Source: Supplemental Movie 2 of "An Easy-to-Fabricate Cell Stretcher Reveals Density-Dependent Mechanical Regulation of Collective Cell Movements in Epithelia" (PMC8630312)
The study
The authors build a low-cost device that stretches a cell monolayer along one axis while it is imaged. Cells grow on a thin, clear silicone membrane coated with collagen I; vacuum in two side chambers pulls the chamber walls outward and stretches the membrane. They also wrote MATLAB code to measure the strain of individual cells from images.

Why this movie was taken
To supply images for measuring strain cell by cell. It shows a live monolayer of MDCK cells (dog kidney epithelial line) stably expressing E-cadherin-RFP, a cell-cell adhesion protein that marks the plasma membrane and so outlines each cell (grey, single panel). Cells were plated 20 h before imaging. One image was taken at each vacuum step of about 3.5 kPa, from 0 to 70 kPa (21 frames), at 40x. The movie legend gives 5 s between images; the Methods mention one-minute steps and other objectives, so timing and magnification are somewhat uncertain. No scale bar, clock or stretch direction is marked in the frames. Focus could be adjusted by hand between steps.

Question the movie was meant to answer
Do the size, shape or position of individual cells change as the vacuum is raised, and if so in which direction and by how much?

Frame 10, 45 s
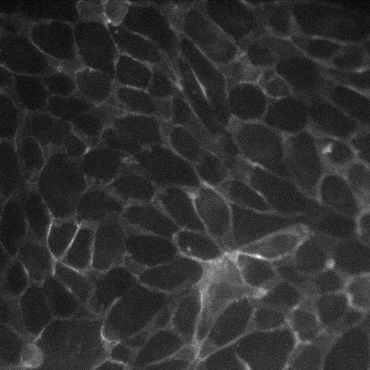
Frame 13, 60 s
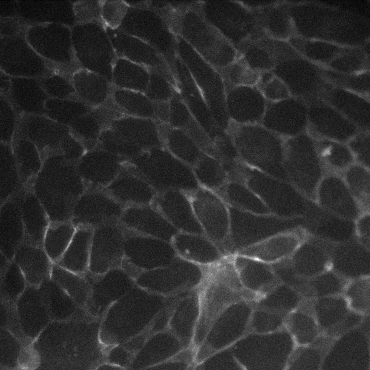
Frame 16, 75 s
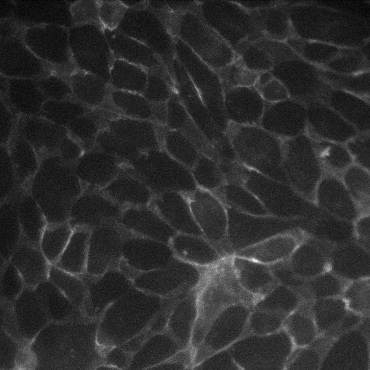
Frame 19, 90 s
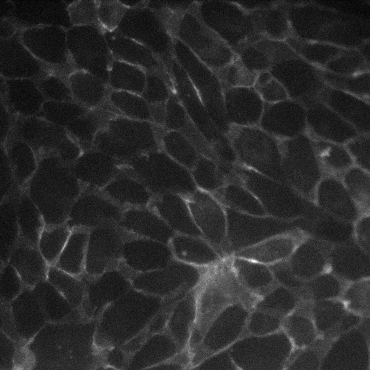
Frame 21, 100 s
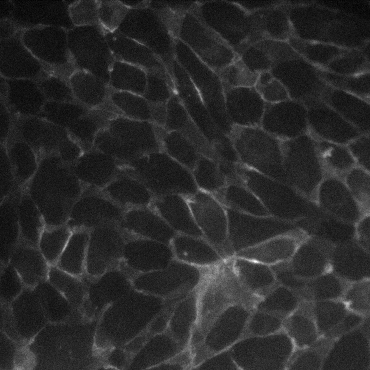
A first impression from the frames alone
One E-cadherin contact beads, then loses its middle while both ends persist. Seen: the border is a continuous line through the early ramp, becomes beaded from about 60 s, and from about 80 s is a clump by the central junction plus a ragged tip, with no distinct line between. It does not return by 100 s, while the wedge-shaped cell's nearby border stays sharp. The change comes when sheet length is almost constant, so it does not track the strain increment. Inference: delayed E-cadherin clustering, internalisation or partial contact peeling under sustained load. A border tilting out of a single focal plane could look the same.

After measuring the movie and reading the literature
One cell border softens in a stretched sheet
In a stretched sheet of kidney cells, one glowing border between a bright and a dark cell loses the sharp line along its middle while both ends stay bright, but a single picture plane and no unstretched control cannot say whether the adhesion protein left, the contact loosened or the border simply tilted.

Untested first: there is no z-stack, second marker, unstretched control or second cell movie. The claim rests on 1 contact in 1 movie.

The contact lies between a bright, E-cadherin-rich cell beneath the central junction and a small dark cell. By frames 19-21 its middle is a soft ramp, with a clump at the junction and a ragged tip at the other end. Middle-third ridge contrast is 0.46-0.51 in frames 15-17, then falls to about 0.25 in frames 20-21, while the neighbouring wedge border and the other usable controls do not fade. Of 139 border segments, 3, including this one, kept 0.855 or less of their ridge strength, and 10 weakened at all. Strain barely changes meanwhile (15.7 to 17.0%, frames 13-21). So the late fade is real in the pixels.

Several measurements limit it. A clump or kink exists by frames 4-9 and the middle was as faint in frames 2-4, at 0.25-0.29. The middle peak falls only about 8% after frame 17, or 17-20% from frame 10 on a fixed line. No dark gap opens. The line fades partly because the dark side brightens.

There is a recording break between frames 16 and 17: the whole field dims and shifts slightly, as after a pause or a hand refocus, which Methods allow. I first took this as the main cause. A direct check went against me: contrast rises 0.03 at the break and falls 0.23 afterwards. Only the clump brightening and part of the edge shift coincide with it. Plain defocus also fails.

My best inference is local remodelling with a tilted or overlapping border. On two hand-placed lines the bright cell's edge moves 3.5-4.7 px toward the dark cell, with controls nearly still. But that shift mostly precedes the fade, a neighbouring automatic segment moves only 0.75 px, and shift does not predict ridge loss over the field. True E-cadherin redistribution therefore stays possible, and tilt is not demonstrated. That stretch caused either is untested.

The paper plots only strain and shape for this experiment and says E-cadherin distribution changes little or not; I could not view Fig. S6. Opened MDCK papers report a mean rise in junctional E-cadherin under cyclic stretch and rupture at far larger strain. What is left as new is one contact of unknown cause, so I score it low.

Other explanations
1. Real E-cadherin redistribution along this contact (clustering toward the junction and/or internalisation), about 0.2. For: clump peak about 3.02 (frame 16) to 3.3-3.4; middle fades in the quiet frames 17-21; controls rise. Against: middle peak falls only 8-20%; no vesicles seen; early frames were equally low; clump jump coincides with the recording break. Stretch as its cause: no control.
2. Change of sampled height (hand refocus or slow focus drift at an inclined membrane), about 0.17. For: focus adjusted by hand; field-wide break at 16->17. Against: the fade comes after the break; 0 of 139 segments shift >=2 px and 5 of 139 >=1 px at it. Plain defocus fails: blur weakens top and wedge too, whereas they rise.
3. Partial contact peeling, about 0.05. Against: no gap, edge moves toward the dark cell; 17% strain against ruptures at far larger strain.
4. Bleaching, scaling or registration, about 0.03. Against: normalised measures; controls rise; residuals small in frames 17-21.

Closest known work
Nearest, opened: PMC8630312 (source): same movie and strain; reports no E-cadherin redistribution; single contacts not discussed. Left as new: one contact's middle fade, cause unknown.
PMC11884571 (passages): E-cadherin-RFP MDCK under cyclic stretch; mean junctional E-cadherin rises over 3 h. Same cells and reporter; opposite average direction; no single-contact fading in the passages read.
PMC11525174 (passages): suspended MDCK sheets rupture at about 300% strain; E-cadherin lost from surfaces after rupture, never before cracks under calyculin; junction height falls with strain. Differs: real cracks, much larger strain.
PMC13370384 (passages): 38% biaxial stretch, rupture defined as a gap; no gap here.
PMC4661603 (passages): punctate tension-related adherens junctions in HUVEC and HGF-treated MDCK; similar clumped look, different trigger.
PMC10173786 (passages): lamellipodia-like protrusions at MDCK junctions; shows such interfaces need not be plain walls; no stretch.
PMC6291457 (abstract opening only): junction straightness and integrity depend on endocytosis and actomyosin, fly.

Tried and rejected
Rejected on checking: my first claim that most of the fade is a step at the 16->17 break (a check puts the fade at 17->21). 'Low diag' control failed to trace. 80-20% fall width unreliable, also in one control. Displacement-field and intensity-change correlations did not separate a pause from a refocus. Uniform defocus rejected by artificial blur. Segment shift as a general explanation of ridge loss: no correlation. Fig. S6 not viewable. Search for the device group's earlier E-cadherin stretch paper did not return it.

